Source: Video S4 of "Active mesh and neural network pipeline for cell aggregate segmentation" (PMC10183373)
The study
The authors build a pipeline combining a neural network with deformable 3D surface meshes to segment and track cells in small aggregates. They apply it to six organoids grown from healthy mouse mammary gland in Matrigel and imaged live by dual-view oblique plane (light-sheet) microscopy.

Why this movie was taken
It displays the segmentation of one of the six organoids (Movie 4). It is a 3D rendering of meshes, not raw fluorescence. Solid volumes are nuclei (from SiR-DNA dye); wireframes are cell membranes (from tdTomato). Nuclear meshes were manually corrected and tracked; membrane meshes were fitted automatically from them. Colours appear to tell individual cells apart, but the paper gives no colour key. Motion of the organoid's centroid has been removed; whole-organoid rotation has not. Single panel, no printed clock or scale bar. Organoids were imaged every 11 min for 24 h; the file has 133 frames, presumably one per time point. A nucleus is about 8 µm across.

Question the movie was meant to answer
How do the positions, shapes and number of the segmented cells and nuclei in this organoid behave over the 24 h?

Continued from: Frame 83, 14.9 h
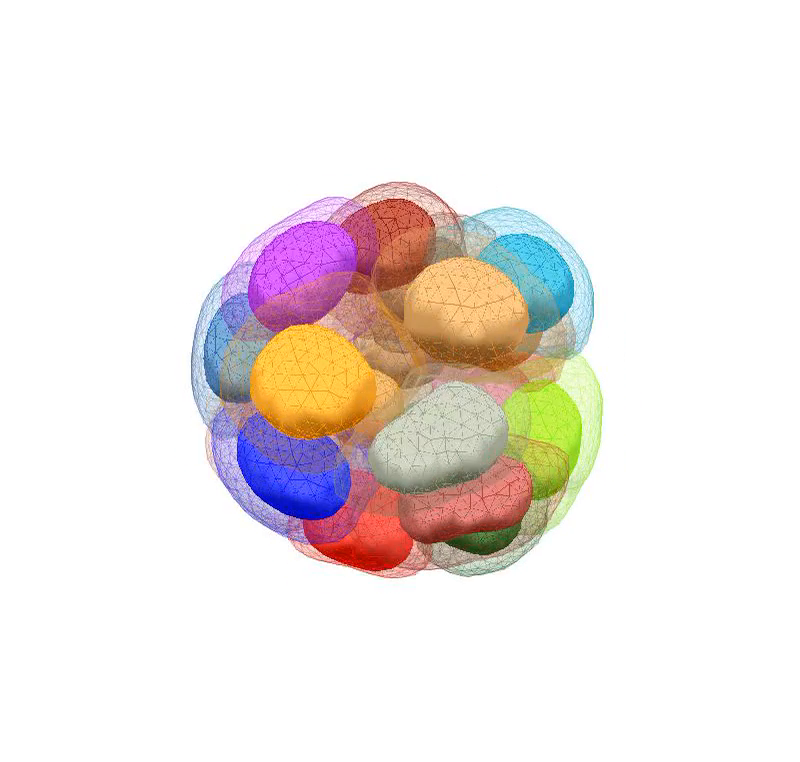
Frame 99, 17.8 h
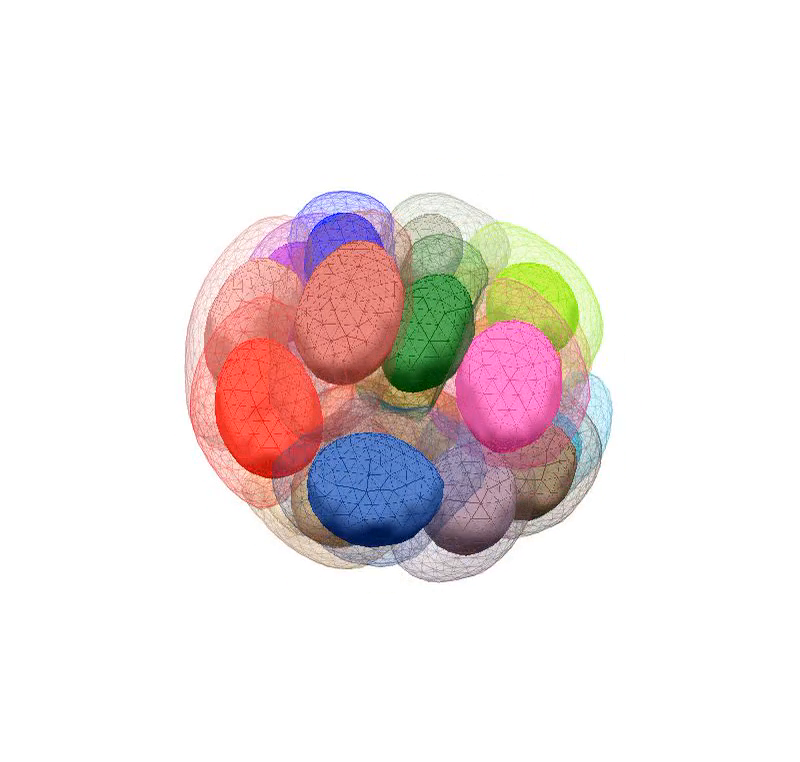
The organoid keeps rolling, now with nearly 18 h of persistent motion. Front cells climb and pass over the top as others emerge below, so the axis lies mostly across our view. A swirl returns after 17.3 h: one flank cell sinks slightly while another rises opposite.

The two stacked central cells again advance in relay. The upper one barely moves until 15.5 h, then surges, its crosswise, bean-shaped nucleus becoming an upright oval by 16.4 h. The lower one, flattened and indented at first, also becomes a broad upright oval, then surges after 16.9 h. Turning explains part of this, but the upper nucleus was indented while facing us, which favours temporary squeezing by neighbours followed by elastic recovery.

During its surge the lower cell pulls ahead of the flank cell it had touched at 17.3 h, so contacts slip as well as turn. The opening left behind shows deeper cells, not evidently a lumen. Both nuclei stay single; I see no division or clear loss.

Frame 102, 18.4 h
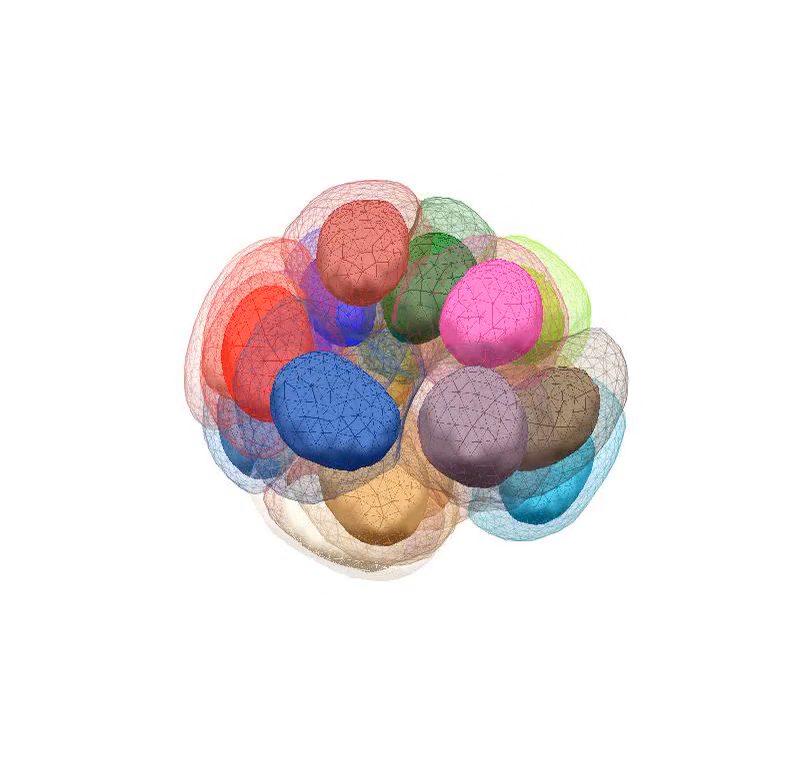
The organoid is rolling almost purely front-over-top, so the swirl noted after 17.3 h has faded and the axis again lies across our view. Nuclei on both flanks rise together with the central ones, while a nucleus that sat at the top at 17.8 h sinks on the far side, visible through the front gap by 18.4 h. This opposite motion front and back is what rotation of the whole cluster predicts.

The relay pattern is weak this time: front nuclei advance steadily, the lower ones by about three-quarters of a nuclear diameter in half an hour, comparable to the fastest earlier pace. The outer cells may be sharing traction more evenly. Some repacking continues: the broad crosswise cell tilts and slides over its flank neighbour, while a slit opens on its other side. Deeper cells show through the central gap, so a lumen is still not evident.

Upper nuclei shorten, probably by foreshortening as they tip over the top. I see no division or clear loss.

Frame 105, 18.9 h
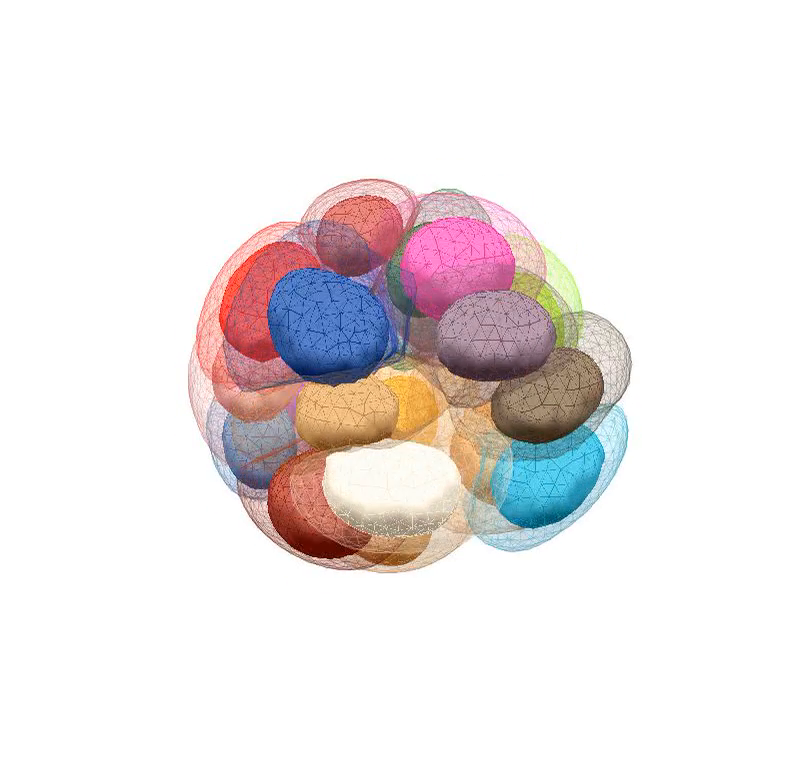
The organoid keeps rolling front-over-top, now close to 19 h, with its drive undiminished: the two leading front nuclei rise steadily by about three-quarters of a nuclear diameter, while new ones emerge from underneath. One flank barely advances, so a rotation pole probably lies near it, although lagging cells there would look similar.

Local repacking is clearest low in the cluster. The follower below the leading pair rises fastest at first, then slows, and its nucleus appears smaller and more crosswise even as it moves onto the face toward us. The cell emerging beneath starts behind it and ends in front, with its membrane over the follower's lower edge. The follower is probably being displaced inward and squeezed between its neighbours, though perspective contributes.

One leading nucleus turns from upright to crosswise, mostly after 18.7 h, consistent with a flattened nucleus tipping over the top. The leading pair separates slightly, and the central gap shows a deep nucleus, so it is not evidently a lumen. I see no division or clear loss.

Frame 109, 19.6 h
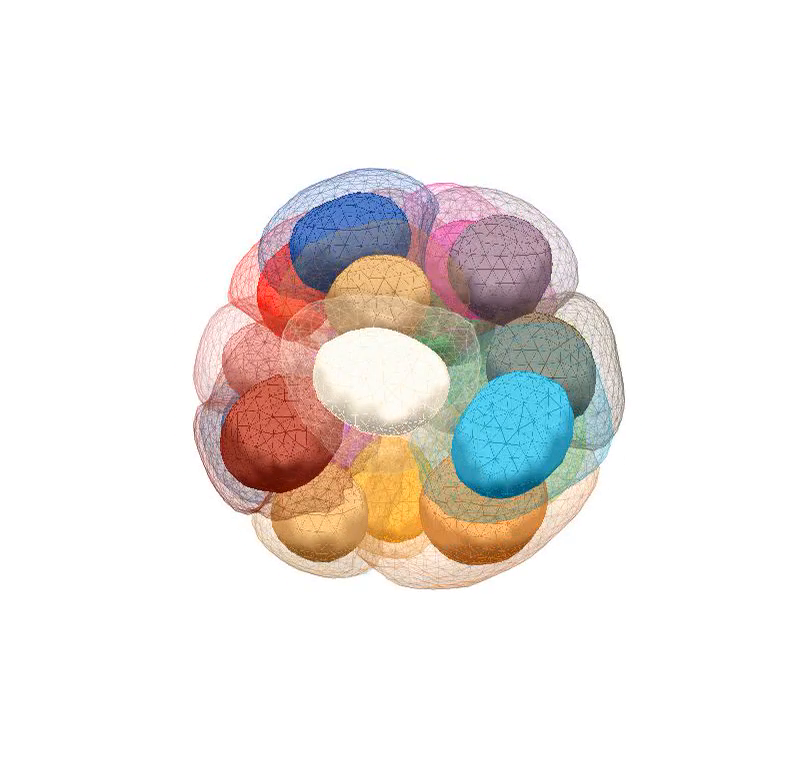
The organoid keeps rolling front-over-top at an undiminished pace, but some swirl returns: cells at the bottom edge sideways, one flank rises, and upper cells slide the opposite way. The axis has probably tilted back toward us, again suggesting that traction among outer cells is redistributing. The two stacked central nuclei climb steadily, about one nuclear diameter each, while the opposite flank lags and its lower nucleus speeds up only after 19.5 h.

The squeezed follower keeps pace with the cell beneath it. Its flattened, crosswise nucleus rounds up by 19.5 h, and its membrane comes to overlie the leading nucleus as that cell tips over the top. This weakens my earlier suggestion that it was being displaced inward; brief compression or overlap in depth fits better.

Deep nuclei descend behind the rising front, as rotation predicts. One appears at the bottom between two separating outer cells, so that space is occupied by a cell and is not evidently a lumen. I see no division or clear loss.

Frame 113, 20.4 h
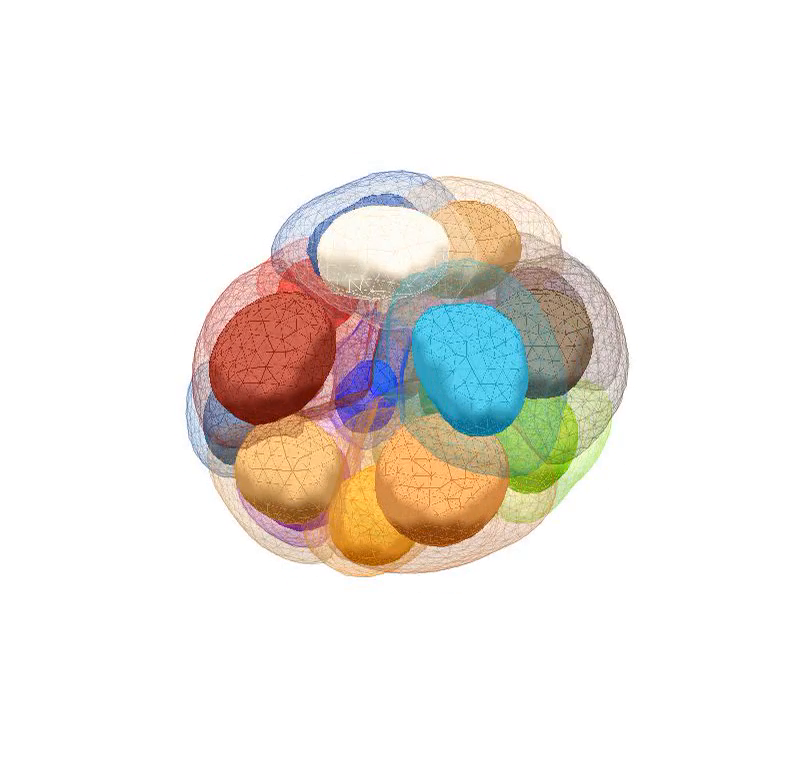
The organoid keeps rolling front-over-top with a slight swirl, so the coupled drive persists beyond 20 h. The leading central nucleus climbs about one nuclear diameter, fastest before 20.0 h. It then appears slower and flatter, probably because it is curving over the top. Upper cells slide toward one flank while lower ones edge the opposite way.

One outer cell appears to be moving into the interior. As the leader climbs away, the space beneath it exposes a small deep nucleus, which is the nucleus that crossed the front near 16 h and sank behind the top at about 18.4 h. From 19.8 h it stops sinking and stays within about a fifth of the cluster radius of the centre, while front nuclei rise past it and others sink behind. A nucleus still on the far surface would have been carried downward. With whole-cluster turning removed, it sits at the rim until about 19.6 h and is then increasingly covered by two neighbours. Its small size partly reflects depth. Crowding, weaker grip on the matrix or pulling by neighbours could draw it inward, but nothing here reports which. A nucleus at this site makes an open central lumen unlikely there.

The following flank cell moves inward as well as up, most clearly after 20.2 h. Its membrane reaches up to overlap the leader while its nucleus becomes narrower below. Junctional pulling and crowding could cause this, though turning contributes. I see no division or clear loss.

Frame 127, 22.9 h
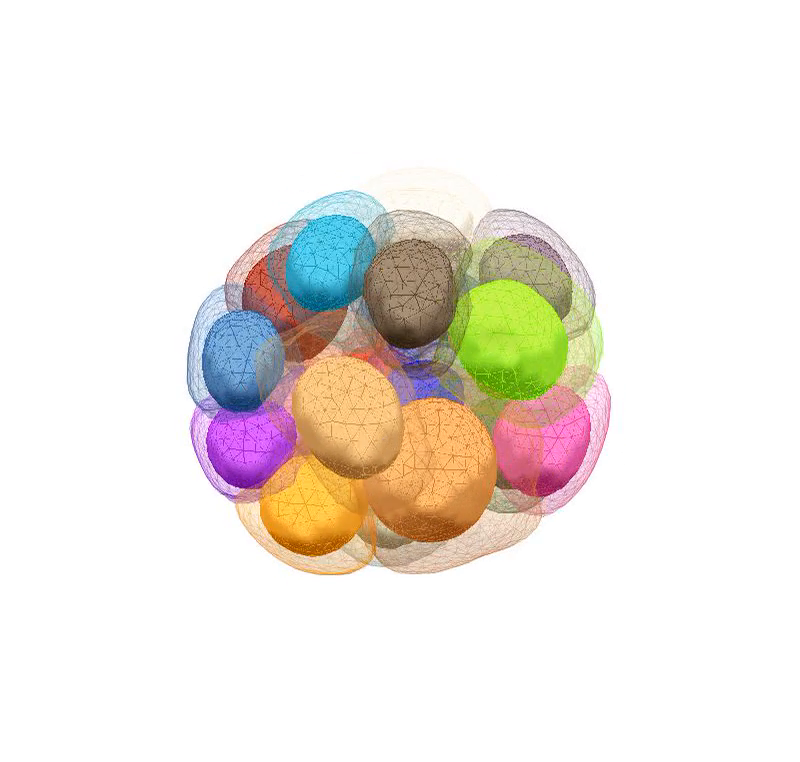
The organoid's coupled rotation slows markedly, to its slowest so far: from about 50° per hour at 19 h to about 20° soon after 21 h and less by 22 h. Earlier slow spells, near 9 and 17 h, were milder and recovered. Until about 21.3 h the roll continues: the leading central nucleus climbs more than one diameter and the cell ahead passes over the top. After that, most front nuclei move less than a diameter in 1.6 h, and hardly at all after 22.5 h. Traction among the outer cells may have become weaker or less aligned, and the axis has swung toward our line of sight. The large lower-front nucleus almost stops while flank cells still rise, which fits a pole nearby.

Residual movement is repacking. From 22.0 h one flank cell moves inward over that stalled neighbour, while the cell below slides the opposite way, so the front gap narrows. Their divergence does not fit rigid turning. The cell that moved inward keeps its nucleus near the centre, beneath the outer cells, for about 2–3 h. By 22.7–22.9 h, with whole-cluster turning removed, its membrane shows between two outer cells on the far side, so it may be pushing back out.

The stalled nucleus remains large and single; perspective or DNA replication could explain its size. Newly visible flank nuclei emerge from behind; I see no division or clear loss.

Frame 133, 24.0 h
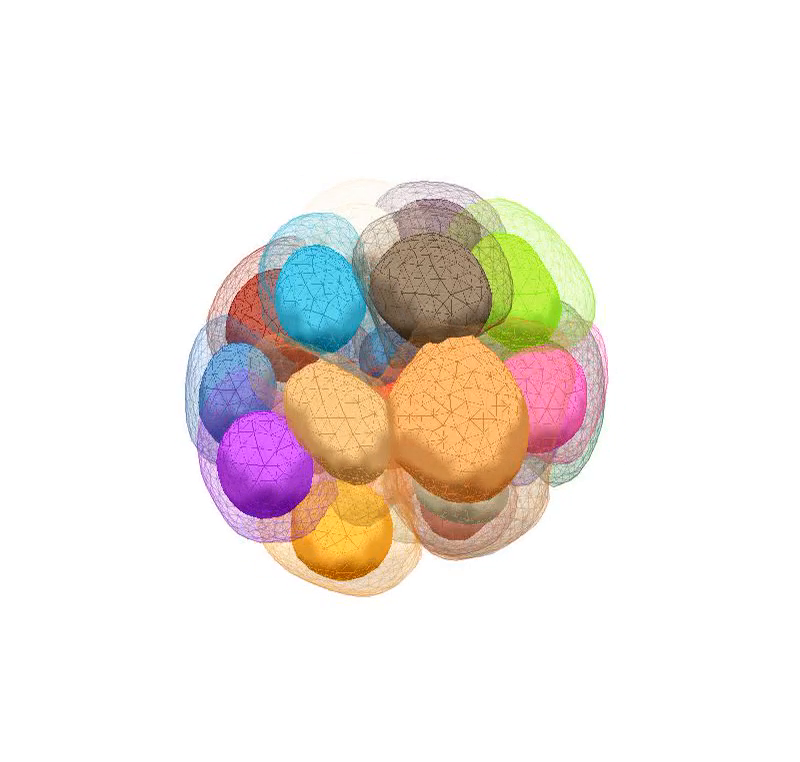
The organoid is still turning slowly at 24 h, now mainly as a swirl facing us: one flank sinks, the bottom cells slide across, the opposite flank rises and the upper cells cross back. This is the opposite sense to the strong swirl at 5.5–6.9 h, so the axis has wandered from tilting toward us to tilting away. The smaller of the two central front nuclei hardly moves, so the rotation pole probably lies near it. That supports axis tilt as part of the slowdown at 22.9 h, although most nuclei move only about half a diameter in 1.1 h, so weaker or less aligned traction may also contribute.

The stalled large cell catches up, as in earlier relays. It barely moves until 23.3 h, then climbs, fastest after 23.6 h, into the space below an upper neighbour. Its round nucleus becomes tapered at the leading end while the adjacent nucleus narrows, consistent with mutual squeezing, though the ragged tip may be a mesh artefact. It remains single.

The cell that had moved inward returns to the surface. Its nucleus disappears from the central gap by about 23.8 h and, with whole-cluster turning removed, comes out on the far side from about 23.3 h between three outer cells, reaching the rim by 24 h. It has therefore passed through the interior in roughly 4 h and gained a new position. Other deep nuclei show through the gap, and no lumen is evident. I see no division or clear loss.

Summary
This mouse mammary organoid is a compact ball of about 20 epithelial cells that turns as a coupled but not rigid body throughout 24 h. In human mammary organoids, alveolar cells also rotate persistently, and collective movement in the branches needs E-cadherin (PMC10903482). Here outer cells probably crawl on the matrix through integrins and actomyosin while cadherin junctions share their pull, but the meshes do not show it.

Turning was evident by 1.6 h and continued to the end, mostly at about 30–60° per hour; one nucleus crossed the front near 2, 8 and 16 h. The axis wandered: a swirl at 5.5–6.9 h weakened into a front-over-top roll by about 9 h, became a sideways sweep with its pole low at the front by 12.4 h, an almost pure roll at 18.4–18.9 h, and a slow swirl of opposite sense by 24.0 h. Pace peaked near 6 and 19 h, dipped near 9 and 17 h, and fell lowest after 21.3 h.

Within the rotation, cells advanced in relays from about 7.3 h: one surged, a follower lagged and stretched, then caught up. Cells exchanged neighbours, and one outer cell passed through the interior after about 19.6 h. Nuclei were temporarily flattened or indented, probably by neighbours. The cluster stayed compact, without obvious growth.

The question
The movie answers this largely. Cells circulate around the organoid while their order slowly changes: neighbours were exchanged at 2.7–5.5 h and by 14.4 h, even with whole-cluster turning removed. Some associations recur or last; one group of three lies side by side at 12.4, 18.9 and 24.0 h. Nuclear shapes change reversibly, notably at 3.8–5.5 h and 14.9–17.8 h, although turning and perspective mimic some changes. About 20 separately labelled nuclei can be recognised both in the first 5 h and in the last hour, so number is stable, with no division or clear loss seen; volumes would need the 3D data. Translation cannot be judged because centroid motion was removed.

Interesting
The rotation persists while its axis wanders and the swirl finally changes sense. Human mammary alveoli, which are hollow and attached to branches, keep one direction (PMC10903482); a small free ball may lack a fixed axis. I am confident of the wandering, but the cause is a guess. Fitting 3D rotation to the tracks, with traction microscopy and integrin or myosin inhibition, would test it.

Cells advance by stretch and catch-up (8.2, 13.1, 14.2–14.9 h), with nuclei deforming as they pass neighbours. Junctions may transmit pull while allowing contacts to slip. I am moderately confident, since depth overlap contributes. Raw membrane images and junction laser cuts or partial E-cadherin blockade would test it.

One cell leaves the surface, spends about 3 h near the centre (19.8–22.9 h) and re-emerges elsewhere by 24.0 h. Inner and outer positions therefore seem exchangeable, so the core is a crossing place and not a fixed population or an evident lumen. I am fairly confident of the path, because two viewpoints agree, but not of the cause. Measuring each cell's radius and matrix contact in 3D, with luminal, basal and apical markers, would test whether such crossings precede sorting or lumen formation.

